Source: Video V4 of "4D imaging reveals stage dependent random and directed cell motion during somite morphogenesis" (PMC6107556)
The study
The authors film living somites, the paired segments of the vertebrate embryo that give rise to trunk muscle and skeleton, and measure growth, cell size and number, division, shape change and cell movement at early, mid and late stages of somite differentiation.

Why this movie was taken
It shows one optical slice, 80 µm deep, through a mid-stage somite (about SIV–SVI); a companion movie shows 100 µm depth. The tissue is an untreated explant from a transgenic chick embryo (HH14/15), cut out with its neighbouring tissues, set in agarose and medium and kept at 37 °C. All cells carry membrane-bound GFP, shown in grey, so bright lines are cell outlines. Two-photon microscopy, single panel, 9 frames. Stacks were taken at 20 min intervals according to the methods; no clock is printed. Original pixels were 0.25 µm; the scale bar is unlabelled (about 20 µm if the movie was not resized). Orientation is not marked.

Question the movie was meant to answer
How much, and in what way, do the shape of the somite and the arrangement of its cells change over time at this depth?

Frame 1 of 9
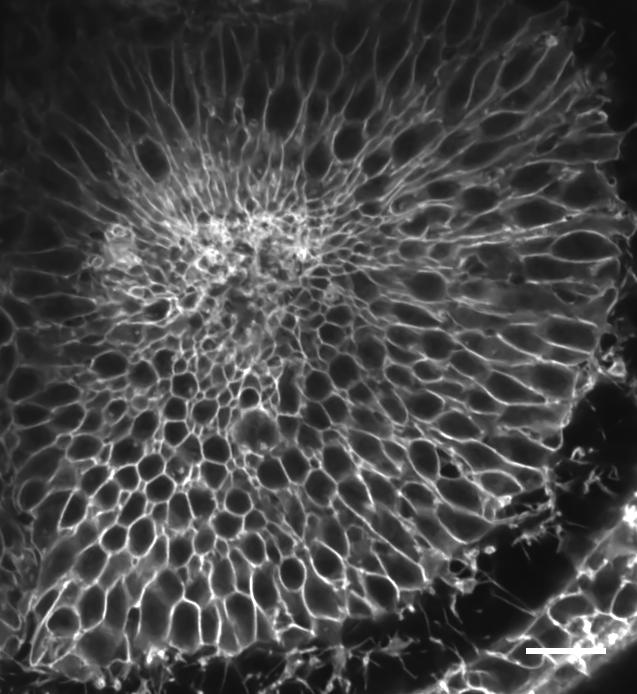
The somite at this stage is a ball of epithelium: tall cells with their apices toward a central space, the somitocoel, which in chick holds loose core cells (PMC9919497), and their bases toward a surrounding matrix-filled space. In chick generally, apical N-cadherin junctions and contractile actomyosin hold the narrow inner ends together, while fibronectin and laminin anchor the bases. Signals from neural tube, notochord and ectoderm later make the ventral part loosen into sclerotome, while the dorsal part stays epithelial as dermomyotome. The movie asks how far shape and cell arrangement shift during this period at one depth.

Here the somite is still largely epithelial. Membrane GFP outlines spindle-shaped cells that converge on a core crowded with membrane. These are probably tapered apices where the slice grazes one end of the somitocoel: the companion stack of this somite shows, about 20 µm deeper, a wide cavity filled with loosely packed cells. The cells' wide parts, likely holding nuclei, sit at staggered levels, as in a pseudostratified epithelium. On one side the cells appear as compact polygons, most likely because the slice cuts them crosswise; their tight packing argues against dispersed mesenchyme. One large round cell among them, about 13 µm across, may be preparing to divide, but no chromosomes are labelled. Basally, cells extend fine processes into the gap, and a few threads reach the neighbouring tissue, whose identity is uncertain without orientation. Such processes could probe matrix or anchor the somite.

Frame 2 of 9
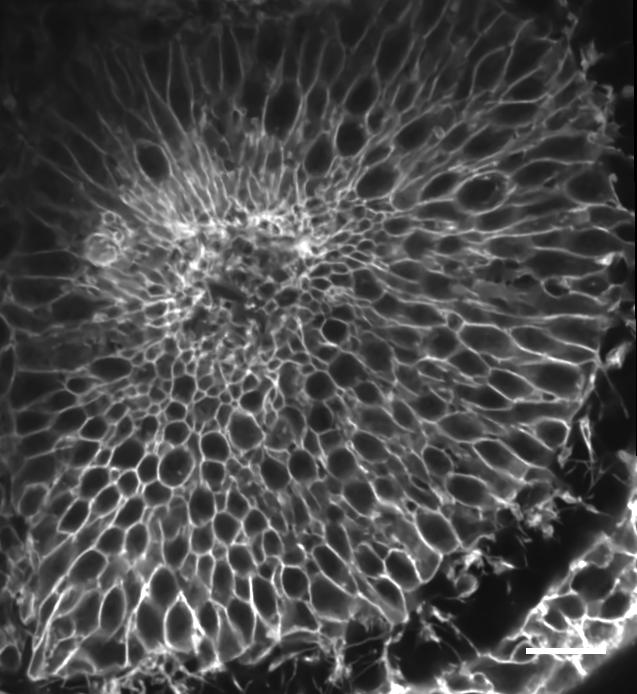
The somite keeps its epithelial architecture over this interval (nominally 20 min) while one of its cells probably divides. Where the large round cell lay, two paler cells now sit side by side, each with roughly half its area, and the small cells around them are still recognisable. That fits daughters just after cytokinesis, although the furrow fell between frames and a lateral shift of neighbours could mimic it.

Elsewhere the same radial array converges on the core, no cells have broken out as loose mesenchyme, and cells slide and swell locally, probably as nuclei shift along their length. A small dark space between cells near the basal side is no longer seen. Next to the core, dark slits now separate some membranes, perhaps a slight opening of the somitocoel's end. In the wall near the apices, a cluster of small rings now includes a pale round body, possibly a dying cell breaking up, but no death marker is present.

The basal surface is most active. The earlier threads across the gap are gone from their place, and cells show different thin processes and looped protrusions, as expected of actin-driven extensions that turn over in minutes. The neighbouring tissue lies slightly closer, possibly through explant drift.

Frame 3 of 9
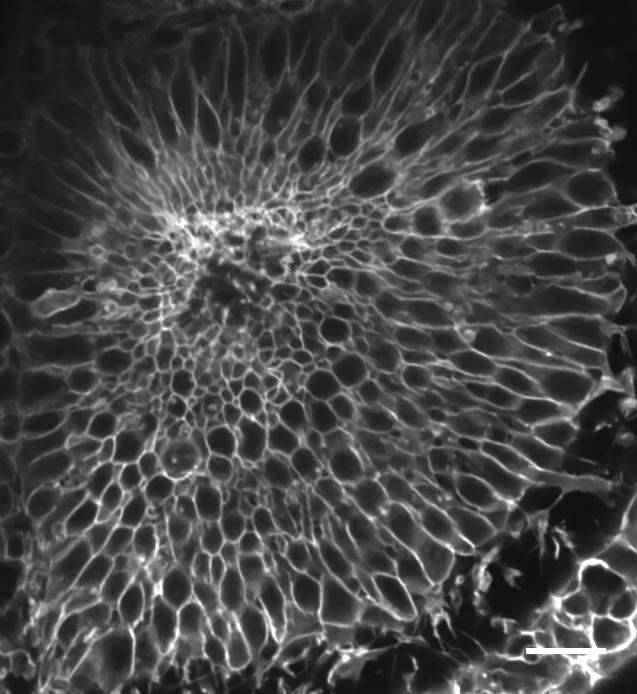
The somite keeps its radial epithelium while its cells go on reshaping in place. The two cells that replaced the large round one now look like their neighbours, one narrow and one polygonal, as daughters would after rejoining the epithelium. Some wide cell bodies near the core can be matched to the previous frame with little displacement, so neighbours probably remain largely together and wholesale mixing looks unlikely at this depth. Around the core, more membranes resolve into a mesh of very small polygons, as expected for constricted apices cut crosswise. The dark centre is a little clearer, which fits the end of the somitocoel, though a slight change in the level of the slice could also expose it.

Within the wall, a cell has rounded and gained a bright, spiky margin on its basal side; division, stress or death are all possible.

The clearest change is basal: a cell now sends a broad, smooth process across much of the gap, unlike the fine threads seen before. It could be an actin-rich protrusion probing or gripping matrix, or a cell beginning to leave, but its neighbours keep a continuous epithelial edge. The adjacent tissue now lies slightly farther away, reversing its earlier approach and favouring drift over active closure.

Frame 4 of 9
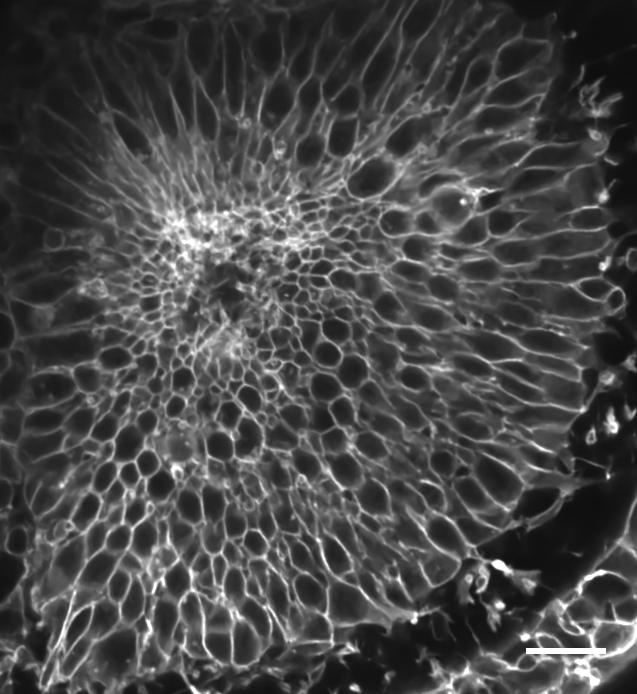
The somite keeps its shape and radial order while its basal cells remodel their contacts with the matrix space. The broad process has not led a cell out of the epithelium: it is now shorter and tapers into a fine thread ending in a bright tip. A strand beside its base bounds a dark pocket that resembles the gap. Partial retraction of an actin-based protrusion that still grips matrix would explain this and weakens the idea of a departing cell, though the process may also have left the slice. Other protrusions have been replaced, while the epithelial edge stays continuous.

Deeper in, several wide cell bodies, including a large oval one and a pair below the core, remain recognisable almost in place, again arguing against wholesale mixing. The dark centre is no larger, and membrane is denser beside it, so the movie does not support steady opening of the somitocoel. The cell that rounded in the last interval keeps its spiky margin and now shows a bright spot; its pale, blurred interior suggests the slice only grazes it, so division, stress or death remain possible.

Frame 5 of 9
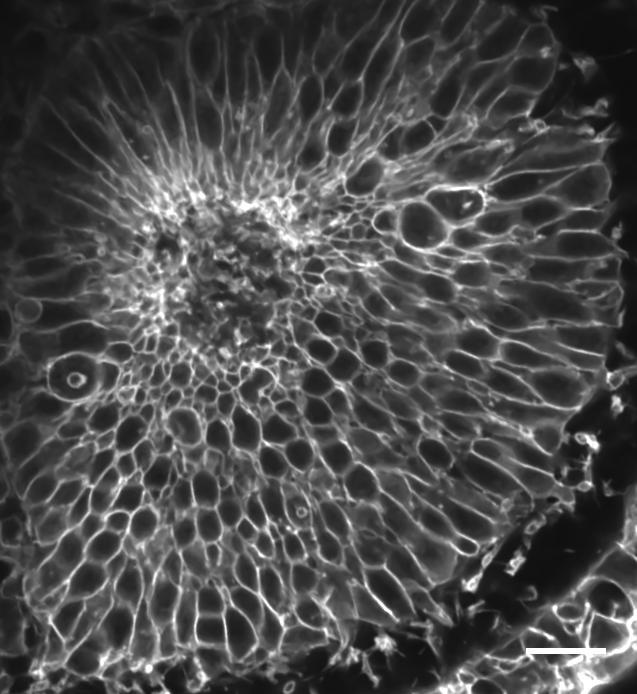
The somite still holds its radial epithelium, but a slightly deeper level of it has probably come into view. Where tiny apical polygons packed tightly around a small dark centre, a broader, dimmer zone of broken membrane fragments now lies, ringed by dense apices. This is probably more of the somitocoel, crossed by apical protrusions, blebs or shed membrane. In the stack taken at the start, such a zone lies only about 5 µm below the first view, and the wall cells too now resemble that deeper level. The 100 µm slice changes in the same step, so movement of the explant or somite through the slice explains the widening more simply than sudden opening, although growth of the cavity could add to it. The cells around it remain packed.

The bright-margined cell now appears as an oval cell, still carrying its bright spot, beside a large round one. They could be daughters, but neither cleavage nor chromosomes are visible, and the change of level may have brought the second cell in. Elsewhere, a large round cell encloses a membrane ring, perhaps a vesicle or engulfed debris. The paired cell bodies below the core stay neighbours, and the long basal process is gone, through retraction or because the slice has moved past it.

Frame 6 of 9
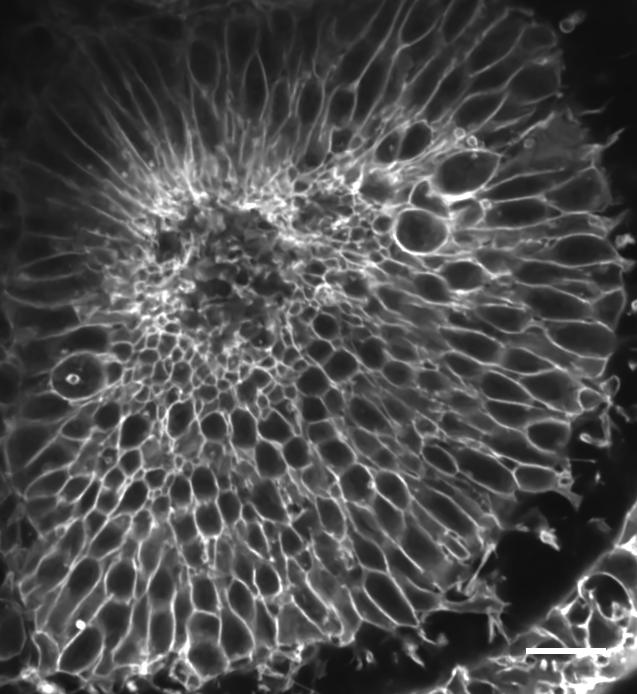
The somite keeps its radial epithelium, while its basal cells now grip or probe the matrix space with broader protrusions. Where fine fragments lined the edge, one region now extends a flat, branched sheet and a straight process. Nearby, the margin curves inward between pointed tips, as if those tips were anchored and under tension, though slice level could contribute. Neighbouring cells stay packed, so this looks more like lamellipodial remodelling than cells leaving.

The widened core persists, with several dark pockets among membrane fragments, and a second small mottled patch now appears among the apices beside it, toward the large round cells. Both fit an irregular end of the somitocoel seen from a level that has stayed deeper than at the start, rather than continued opening.

The large round cell beside the apices stays round, now next to a crescent-shaped profile and a larger oval one. Mitotic rounding would fit, but no cleavage is visible, and the altered profiles weaken my suggestion of daughters. The cell enclosing a membrane ring persists almost in place, again showing limited local rearrangement.

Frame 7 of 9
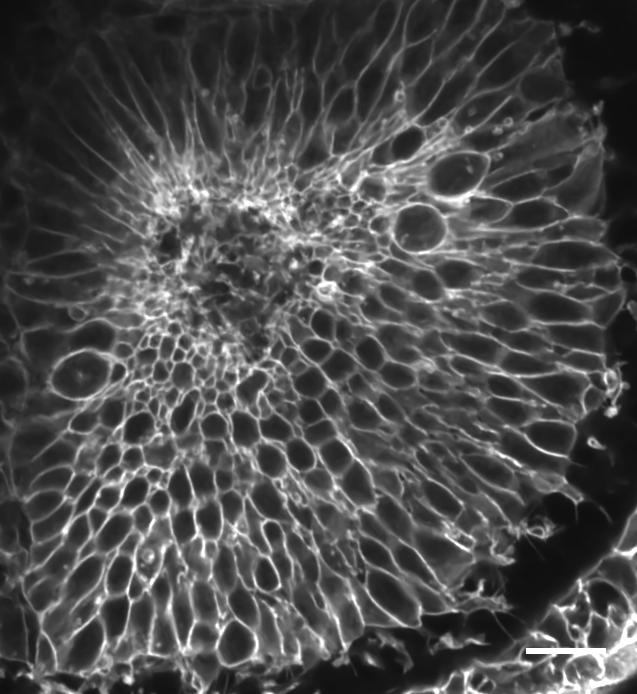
The somite holds its epithelial form while its basal cells swap broad protrusions for finer ones. The straight process has disappeared and the branched sheet has become a ragged strip bearing hair-thin threads, while one of the pointed tips now extends as a blunt process with threads of its own. The margin beside it still curves inward, which fits continued anchorage under tension, though the slice may have shifted. Actin-based probing of matrix would explain this turnover, and the cells behind remain packed.

The widened core persists for a third frame, but finer membrane fragments fill it and its dark pockets are less distinct, so the cavity shows no progressive opening.

The large round and oval cells beside the apices stay in place, while the crescent profile between them has gone. Prolonged rounding without cleavage leaves mitosis unproven. The cell that enclosed a membrane ring is now oval with only a faint spot inside; the vesicle probably moved out of the slice or shrank. These persistent landmarks again argue for local reshaping rather than wholesale rearrangement.

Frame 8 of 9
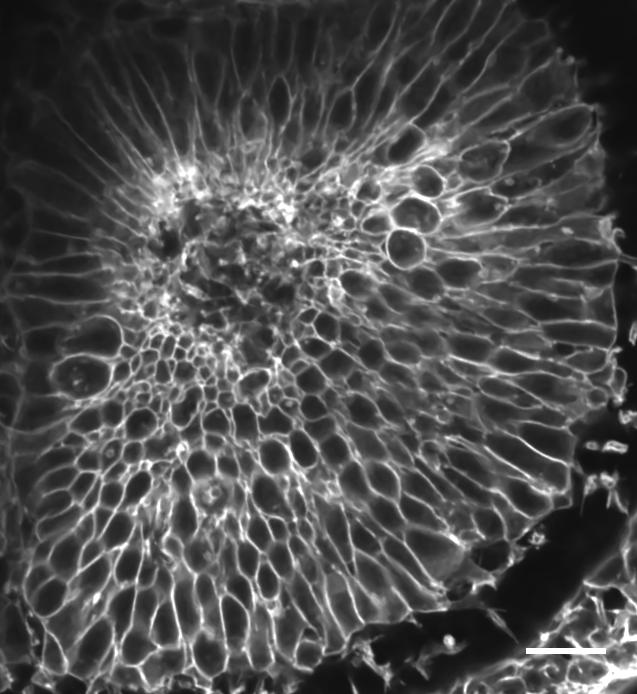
Cells beside the apices have probably divided, the second such case here. The large round cell, about 13 µm across, is replaced in the same place by two smaller rounded cells pressed together along a flattened shared membrane, each with roughly 60% of its area in the slice, as expected after cytokinesis. The neighbouring large oval cell is also gone, with a small round cell and an oval one near its place, possibly a second pair. My doubt about mitosis in frame 7 now looks too strong. The furrow fell between frames, but the walls and core elsewhere keep their pattern, so a large shift in slice level is unlikely to have produced the pair. In other pseudostratified epithelia, cells round up and divide apically, as these positions suggest. Across the core, the cell that lay dimly beside the rounded one is now a large, clear profile abutting it; neither has shrunk much, so that is not clearly a division.

Basally, the cells' ragged fringe has given way to a smoother edge enclosing dark pockets; isolated membrane pieces in the gap are probably cut-through processes. The widened core and radial order persist, so probable divisions rearrange neighbours locally without breaking the epithelium.

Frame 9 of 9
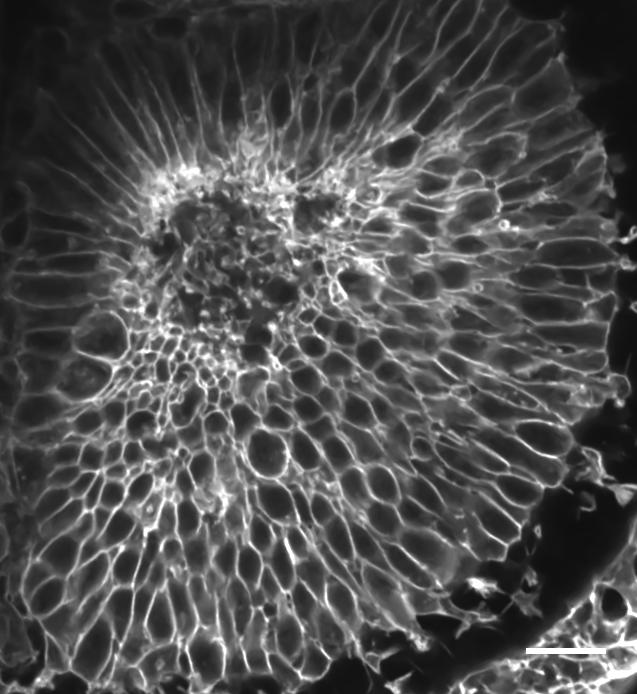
The somite ends the movie as the same radial epithelium, with its cells still reshaping locally. Where the probable daughter cells lay beside the apices, spindle-shaped profiles now fill the space. Daughters have probably re-elongated and rejoined the pseudostratified layer: much of the wall and the core keep their pattern over this interval, so a large change of slice level is unlikely, though single cells can still slip out of view and division is not proved. Deeper in the wall, one cell now looks large and round among its packed neighbours; it may be rounding for mitosis. The abutting pair across the core persists.

The core keeps its membrane fragments, with clearer dark pockets at its margin, including the patch beside it. This fits an irregular end of the somitocoel, and over the movie the view has come to match tissue several micrometres deeper than at the start.

Basally, several cells bulge with blunt ends, while strands and a bright membrane clump bound a larger pocket, probably protrusions still attached to matrix. At this depth, then, overall form changes little across the movie; cell outlines and basal contacts change most, with no clear dispersal into mesenchyme.

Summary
The somite is a pseudostratified epithelium whose cells converge apically on the somitocoel and contact matrix basally. In other work, apical junctions with actomyosin and basal fibronectin and laminin hold this arrangement; none was labelled here. Times are nominal, from 20 min intervals. The slice grazes one end of the somitocoel; the companion 100 µm movie shows the wide cavity below, filled with loose core cells. From 0 to 160 min the epithelium stayed radial and continuous while its cells reshaped locally. Basal cells replaced their protrusions between most frames: a broad process crossed much of the gap at 40 min, had shortened to a thread by 60 min and was gone by 80 min, with no cell seen leaving. Between 60 and 80 min the core became a wider zone of membrane fragments, which persisted to 160 min. Core and walls then matched tissue about 5 µm deeper in the starting stack, and about 8 µm deeper by the end, so the slice probably cut the cavity at another level. Two large round cells of about 13 µm each gave way to two cells of about half to two thirds of their area, between 0 and 20 min and between 120 and 140 min. By 160 min spindle-shaped profiles filled the second place, so division is probable but unproven.

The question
At this depth the somite's visible shape changes little: frames 1 and 9 show a similar curved basal edge and radial order, though part of the outline lies outside the field. Arrangement changes locally, through altered cell outlines, basal remodelling and probable division (frames 1 to 3 and 7 to 9). Several cell bodies stay near their places across frames 2 to 7, arguing against wholesale mixing, and no dispersal into mesenchyme is seen. The core differs most, broadening at frame 5 and staying broad, but a change of level explains much of this. The movie answers the question partly. Small overall shape change is fairly clear, but cells can leave one slice between frames, so neighbour exchange and true cavity growth cannot be measured from it alone.

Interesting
First, the core widens at frame 5 in the same step as the walls come to resemble a deeper level, and the 100 µm slice shifts too. I am fairly confident that level changed, but not whether the explant drifted or the somite grew through a fixed plane; the fragments themselves could be apical protrusions, shed vesicles or edges of core cells. Full stacks registered to a fixed landmark, with N-cadherin, aPKC and cleaved caspase-3 staining, would separate these.

Second, cells beside the apices look large and round in frames 5 to 7, nominally 40 min, before the probable division, whereas the round cell of frame 1 has already been replaced by frame 2. If the later cells are the same throughout, some mitoses may be slow, or explant or light stress may delay them. My confidence is low to moderate. A histone reporter imaged every 2 min, at different light doses, would test this.

Third, basal cells extend broad processes, sheets and threads, and their margin curves inward between pointed tips (frames 6 and 7), so protrusions may anchor the somite under tension. In younger chick somites, basal extensions connect cells to surrounding tissues and fibronectin is their likely ligand (PMC2759537). Turnover is clear; tension is a guess. Faster imaging with labelled actin and fibronectin, laser cutting of processes and integrin blocking would test it.

